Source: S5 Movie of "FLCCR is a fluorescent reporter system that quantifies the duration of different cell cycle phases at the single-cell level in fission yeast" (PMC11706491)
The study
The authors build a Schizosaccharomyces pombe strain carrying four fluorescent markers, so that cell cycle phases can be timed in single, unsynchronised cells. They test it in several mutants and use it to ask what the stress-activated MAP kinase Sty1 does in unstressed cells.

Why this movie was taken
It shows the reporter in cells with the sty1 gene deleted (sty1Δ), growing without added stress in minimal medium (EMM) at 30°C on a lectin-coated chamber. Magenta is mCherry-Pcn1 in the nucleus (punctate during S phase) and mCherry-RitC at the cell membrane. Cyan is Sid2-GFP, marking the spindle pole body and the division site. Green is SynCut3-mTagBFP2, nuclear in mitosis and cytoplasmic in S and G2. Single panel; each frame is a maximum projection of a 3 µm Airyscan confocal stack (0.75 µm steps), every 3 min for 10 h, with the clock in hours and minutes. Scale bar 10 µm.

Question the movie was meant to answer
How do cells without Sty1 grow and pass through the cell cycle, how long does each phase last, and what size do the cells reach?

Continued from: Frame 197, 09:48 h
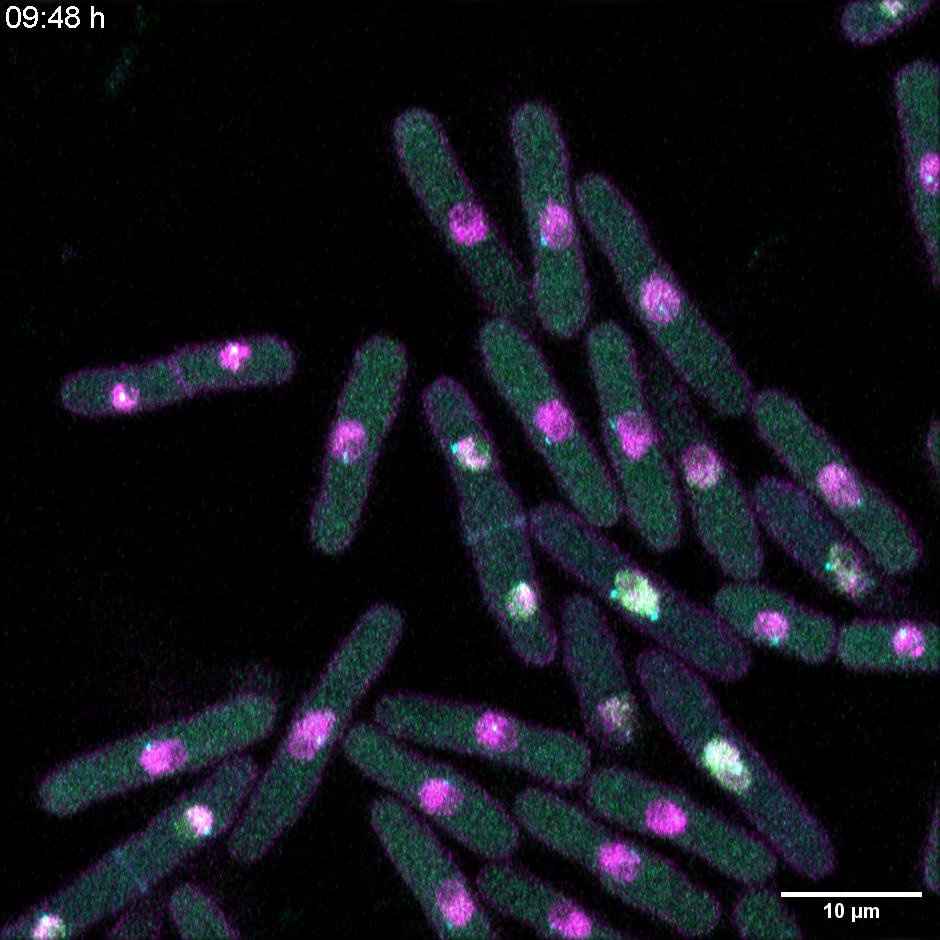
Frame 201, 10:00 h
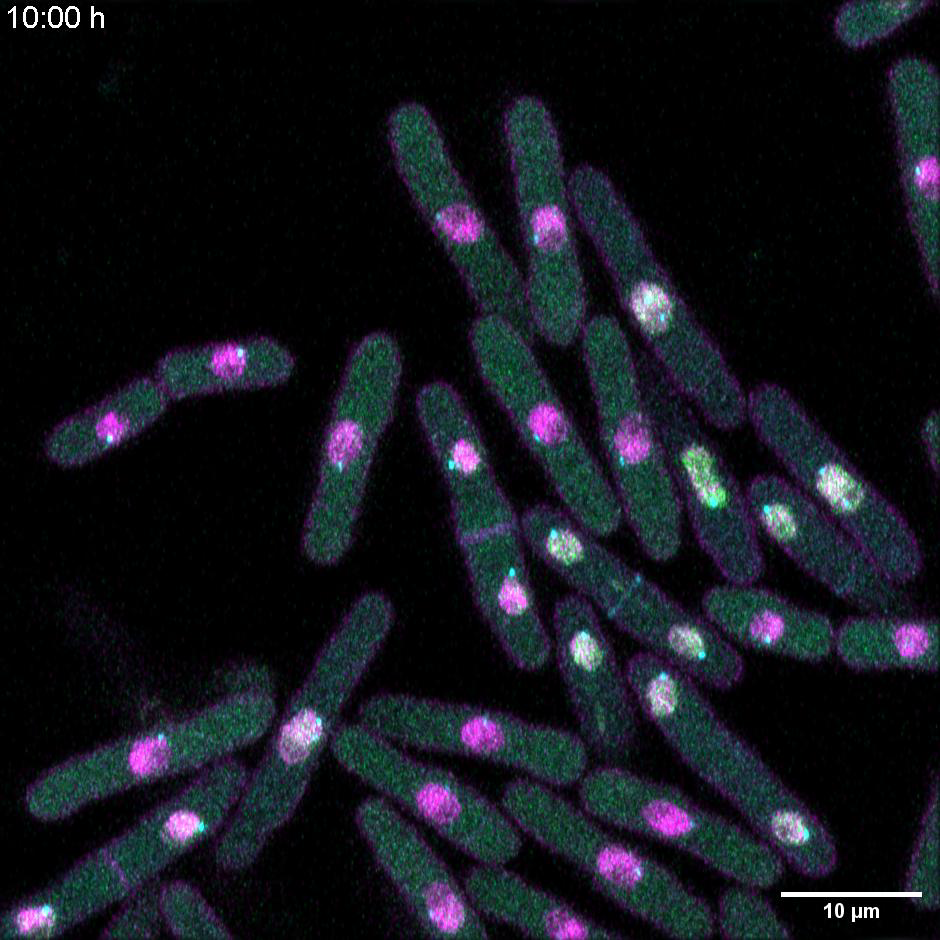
Cdk1 activation is spreading through the colony as the movie ends. The 19 and 21 µm cells elongated their nuclei by 09:51 and divided them by 09:54, nearly together despite their different sizes. Sid2 now lines the shorter cell's division site, and a SynCut3-containing remnant lies between its nuclei. Another clear cell imported SynCut3 by 09:51 and elongates now. Cells of about 17, 21 and 22 µm have just followed, so entry size still varies.

Pcn1 stays concentrated in these mitotic nuclei, dimming only modestly as they stretch and divide, and it brightens again in the septated central cell's compact nuclei. No cell in this last group shows the abrupt loss into the cytoplasm seen earlier in four long cells, so that loss looks like an occasional accident, perhaps of the stretched envelope, rather than a routine mitotic redistribution.

The isolated pair parted around 09:57, at only 9–10 µm each and about 45 minutes after import. Over ten hours, sty1Δ cells divided at roughly 16–28 µm after similarly brisk mitoses, suggesting that G2 length and birth size account for most of the variation.

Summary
Fission yeast cells extend at their tips through G2, and Cdk1 then triggers mitosis, reported here by SynCut3 entering the nucleus. Spindle pole bodies marked by Sid2 separate, Sid2 moves to the division site as Cdk1 activity falls, and RitC-marked membrane closes across the middle. At 00:00 one cell was septated and three others looked to be in G2. Those three reached about 24 µm to at least 26 µm and entered mitosis between about 01:40 and 02:15. The first septated cell's daughters followed from about 03:00, at up to 27–28 µm. The second generation divided from 03:57 to about 05:45, and by 06:24 nearly all cells were back in G2. From 06:30 divisions were staggered and the waves overlapped. Most cells entered mitosis at 18–22 µm, though one delayed cell reached 26–27 µm and a few entered near 16–17 µm. Clumpy, bright Pcn1 around septation, smoothing near separation, suggests S phase there. Growth and division were continuing at 10:00.

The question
Partly answered. sty1Δ cells grow and divide repeatedly, mostly at 18–28 µm (full range about 16–28 µm), against about 14–18 µm in the study's wild-type movie, filmed the same way. SynCut3 stays nuclear for about 27 min (01:42–02:12, 06:45–07:12), close to about 24 min in wild type, so mitosis is barely changed. Daughters separate roughly 15–40 min after it leaves (05:21–06:12, 09:24–09:42). Pcn1 is most uneven about 25–45 min after SynCut3 import in both strains, so S phase does not obviously shift, though discrete foci are rarely clear enough to time it exactly. Successive mitotic entries are about 2 h apart in two early families and 2 h 45 min to 3 h in two others; a few wild-type pairs take about 3 h. The large size therefore does not come from longer cycles alone: cells are born long and grow quickly, about 5 µm per hour in one G2 cell (00:00–01:12). G2 takes most of the cycle and probably most of its variation, as the delayed left-hand cell shows (07:39–08:39). Entry at a larger size fits a need for Sty1 in activating Cdk1, but few complete lineages were filmed and some cells tilt, so the movie supports this without proving it.

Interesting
1. Four long cells abruptly lost a third to a half of their nuclear Pcn1 in mitosis, while the cytoplasm gained mCherry, then refilled by septation (03:06, 04:45, 07:57, 08:18). SynCut3 fell or stayed low in three of them but kept rising in the fourth. The envelope may break briefly as it stretches, although altered Pcn1 transport is possible. I am confident of the loss and return, less so of the cause. Ordinary mitoses show only a modest Pcn1 dip in both strains, and I found no clear match in flat-lying wild-type cells. Imaging an inert nuclear protein and an envelope marker, in long and short cells, would test this.

2. Division length fell from 24–28 µm in the first cycle to mostly 18–22 µm later, with some cells at 16–17 µm, within the wild-type range. The founders may have been unusually long by chance, or cells may have adapted to the chamber. Confidence is moderate, since few founders were filmed. Longer movies of many lineages, with and without pre-growth in the chamber, would test this.

3. Pole bodies swing from the tip-facing to the septum-facing side of daughter nuclei after anaphase (07:18, 09:12). Microtubules from the division site probably pull or push them. I am confident of the movement but less so of the mechanism. A tubulin marker and brief microtubule depolymerisation after anaphase would test it.

